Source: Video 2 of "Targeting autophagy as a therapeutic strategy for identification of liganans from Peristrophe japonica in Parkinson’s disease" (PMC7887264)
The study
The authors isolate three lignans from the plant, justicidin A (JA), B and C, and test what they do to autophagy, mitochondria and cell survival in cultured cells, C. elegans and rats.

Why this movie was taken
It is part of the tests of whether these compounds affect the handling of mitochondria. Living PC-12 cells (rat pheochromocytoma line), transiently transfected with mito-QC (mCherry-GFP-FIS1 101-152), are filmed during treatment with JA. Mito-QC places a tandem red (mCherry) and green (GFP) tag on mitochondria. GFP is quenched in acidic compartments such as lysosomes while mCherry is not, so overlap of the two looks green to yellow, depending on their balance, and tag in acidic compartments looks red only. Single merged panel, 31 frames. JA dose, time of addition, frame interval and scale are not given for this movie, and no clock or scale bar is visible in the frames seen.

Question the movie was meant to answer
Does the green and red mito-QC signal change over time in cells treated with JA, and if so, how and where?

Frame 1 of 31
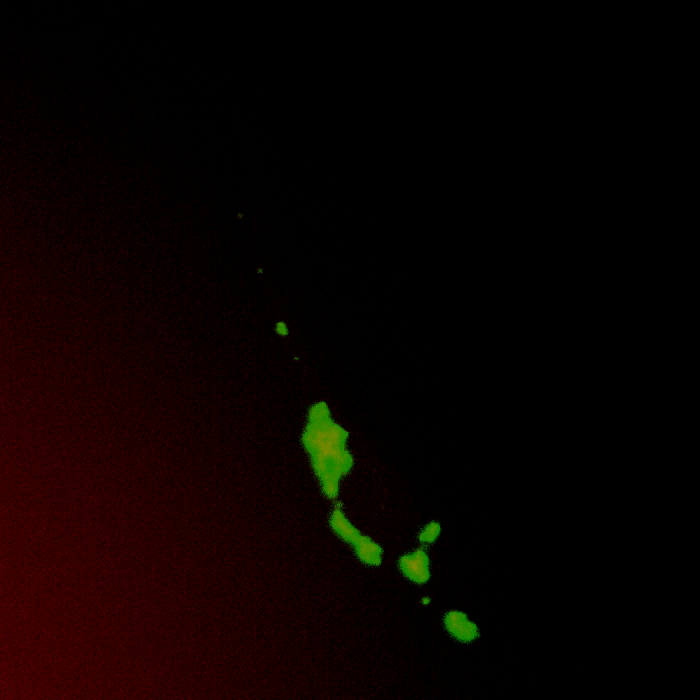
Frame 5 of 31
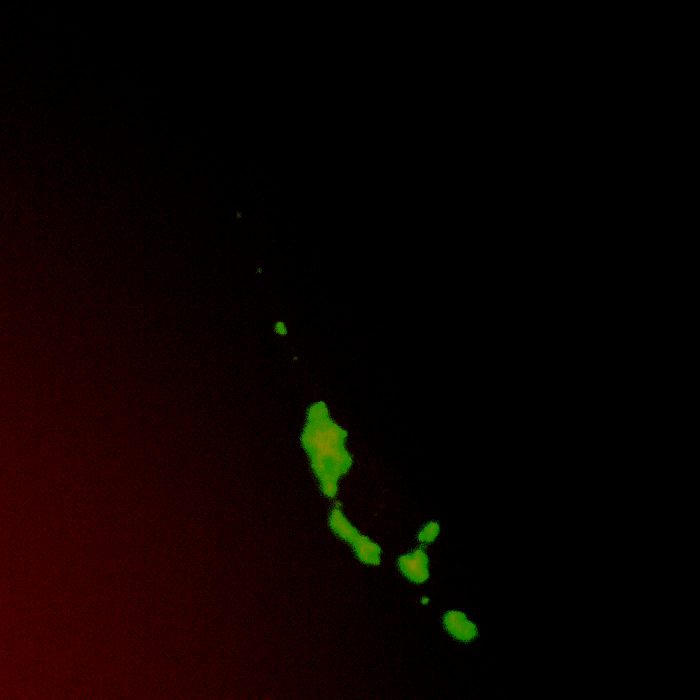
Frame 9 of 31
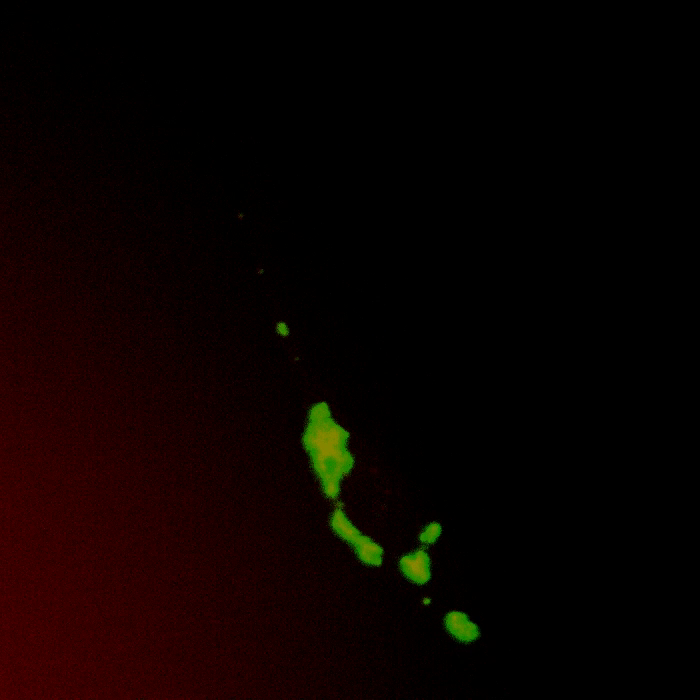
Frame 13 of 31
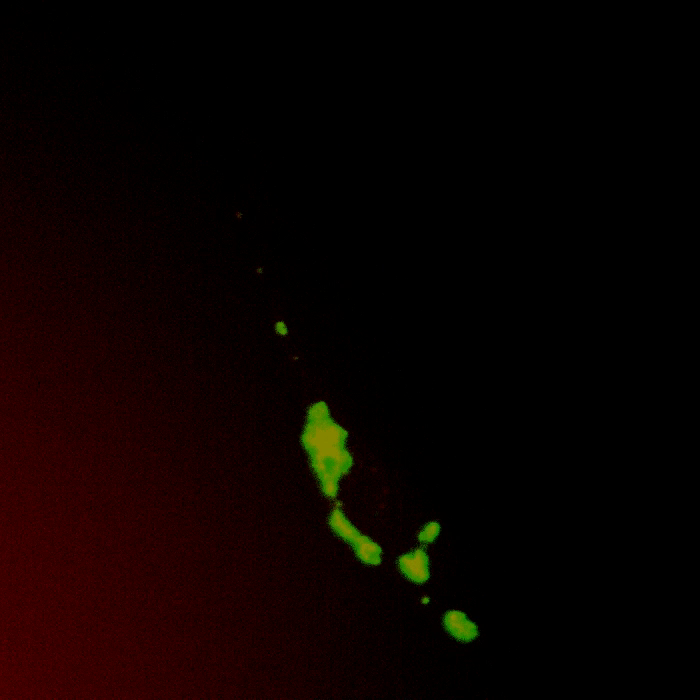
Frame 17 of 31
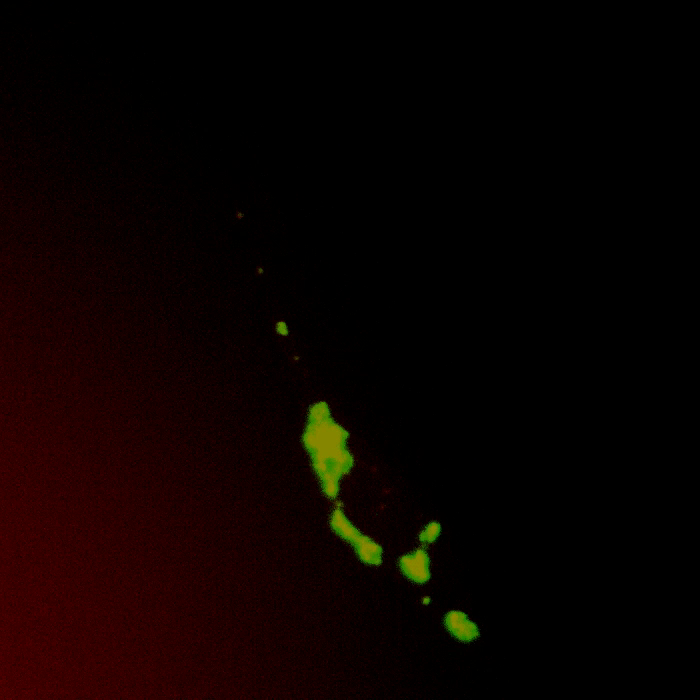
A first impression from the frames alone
MCherry rises across the whole cell with GFP steady, and the rise accelerates. Mitophagy should lower GFP one mitochondrion at a time. Here separate bodies gain mCherry together while GFP rims keep their brightness and area. By the note estimates, specks reach about 2-fold at frame 17, 3-fold at frame 21 and 5- to 7-fold at frame 31, so most of the gain comes in the second half. Simple maturation of a fixed tag pool should slow toward a plateau, although two-step mCherry maturation can begin with a lag. Candidates are light-driven change (mCherry photoactivation or GFP conversion to a red form, with any GFP loss hidden by clipping in the bright cores), ongoing tag synthesis and maturation, rising excitation, or display rescaling. If JA or imaging light drives it, a rising red:green ratio would be a false mitophagy readout.

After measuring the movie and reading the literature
Red mitochondrial tag brightens while green stays flat
In one filmed cell meant to show a drug sending mitochondria to be digested, the measurable green tag did not fade; the red tag brightened several-fold in all spots alike, so this film's falling green-to-red ratio is not by itself evidence of digestion.

Limits first. This is one cell in one film, with no vehicle, clock or raw data. Green is clipped in bright cores, pixel regression did not favour my reading, and one faint speck rose less than the rest. The cause cannot be tested.

Mito-QC reports mitophagy because acid quenches GFP but not mCherry, so mitophagy should make individual bodies lose green at their own times. That is not seen here. Rim green changes by at most 3% in 4 of 4 larger bodies. Red rises in 16 of 16 detected spots; in the 7 that are bright enough and unclipped it reaches 3.7-5.5-fold at frames 24-28, consistent with one common factor. Late gain exceeds early gain, and large-body halos do the same.

The most telling comparison is between three green-containing spots and four red-only specks: they gain the same factor within error. This argues against GFP turning red, and against the specks being newly delivered mitochondria; the three best-measured are already red early and brighten with everything else. Black level may hide some dim green, and the pixel test leans slightly the other way.

A pure display gain fails, because background and its noise fall while the imposed gain in simulation raises noise almost sixfold. Unknown gamma could shrink the true factor to about two, but acceleration survives. One-step and two-step maturation curves fit worse than accelerating ones, and new tag should have raised green.

What remains is inference. Red illumination may have increased while an unrelated glow fell; I could not test whether that glow is excited fluorescence, and spots share no flicker. Or mCherry itself brightened, perhaps by light. I favour the first, weakly. Bodies barely move, which suggests a short film or an inert cell.

The paper takes Video 2 as mitophagy through a decreased GFP/RFP ratio. Supplementary Fig. 14b, the one figure of this assay, plots whole-field ratios of about 23% of control for JA without separating channels. A several-fold red rise alone would lower this film's ratio comparably. That does not show the controlled 24 h figure is wrong; it shows that this film does not independently support it. Video S1, another reporter, shows green falling with little red change.

The nearest paper opened shows TagRFP-T photoactivation biasing a green-red ratio by over 50%. What is left is a description of one film, most likely an acquisition or reporter artefact.

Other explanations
1. Light-driven mCherry brightening, about 20%. For: common factor, GFP flat, background not raised. Against: constant light should slow, not accelerate; no paper opened shows it at this size for ordinary mCherry; light dose unknown. Not testable. 
2. Maturation of a fixed pool, or new tag, about 14%. For: common factor if tag has one age. Against: one-step and two-step fits lose; new tag should raise GFP, flat at rims, unless loss balances it. Late accelerating supply cannot be fully excluded without a clock. 
3. Display or gamma, about 14%. For: compressed, clipped export with unknown processing. Test: undoing gamma 2.2 or 3 cuts the pooled fold from 4.8 to 2.0 or 1.7 but acceleration remains, so size could be exaggerated. Against pure gain: background and noise fall. 
4. GFP turning red, about 4%. Against: four red-only specks with almost no visible GFP gain the same factor. For: pixel regression leans slightly to green; black level may hide dim GFP. 
5. Progressive mitophagy as the main cause, about 6%. For: red-only specks exist; core green is clipped. Against: three well-measured specks are already red early and brighten with everything else; no rim green falls. 
6. Focus change or crossfade, about 2%: width steady, noise independent between frames.

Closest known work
Nearest opened: PMC7160135 (passages). Same: red-protein brightening biases a green-red ratio (TagRFP-T, over 50%). Differs: light cause shown there by alternating excitation; here mCherry, larger displayed factor, cause unknown. Left as new: only the description of this one mito-QC film. 
PMC4493561 (passages): EGFP reddens at 405 nm while green falls, saturating; here green flat and accelerating. 
PMC5802385 (passages): mCherry recovery in yeast as one exponential; different shape. 
PMC6961211 (passages): mito-QC scored as local ratio peaks; does not report this rise. 
PMC11422238 (passages): mito-QC flow ratio against controls; not reported in passages read. 
PMC9385206 (passages): RFP persists in lysosomes; could apply to specks, not green bodies. 
PMC3821618 (passages): mCherry flickering dark states, sub-millisecond and at confocal laser intensities; not a slow rise. 
PMC13034455, PMC7405548: search listings only.

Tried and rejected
Pure display gain (simulation gives noise 31.5 v observed 5.6 to 4.9). Gamma as sole cause of acceleration (acceleration survives gamma 3, but fold shrinks to 1.7). Focus and crossfade. Shared flicker as proof of lamp change: came out negative. Pixel regression of gain on red versus green: did not support my reading. First speck apertures: two overlapped, replaced by automatic detection. First halo exponential fit failed; rescaled refit converged. Whether the glow is fixed to camera or sample: not tested. Ten searches or fewer; none reported this for mito-QC.

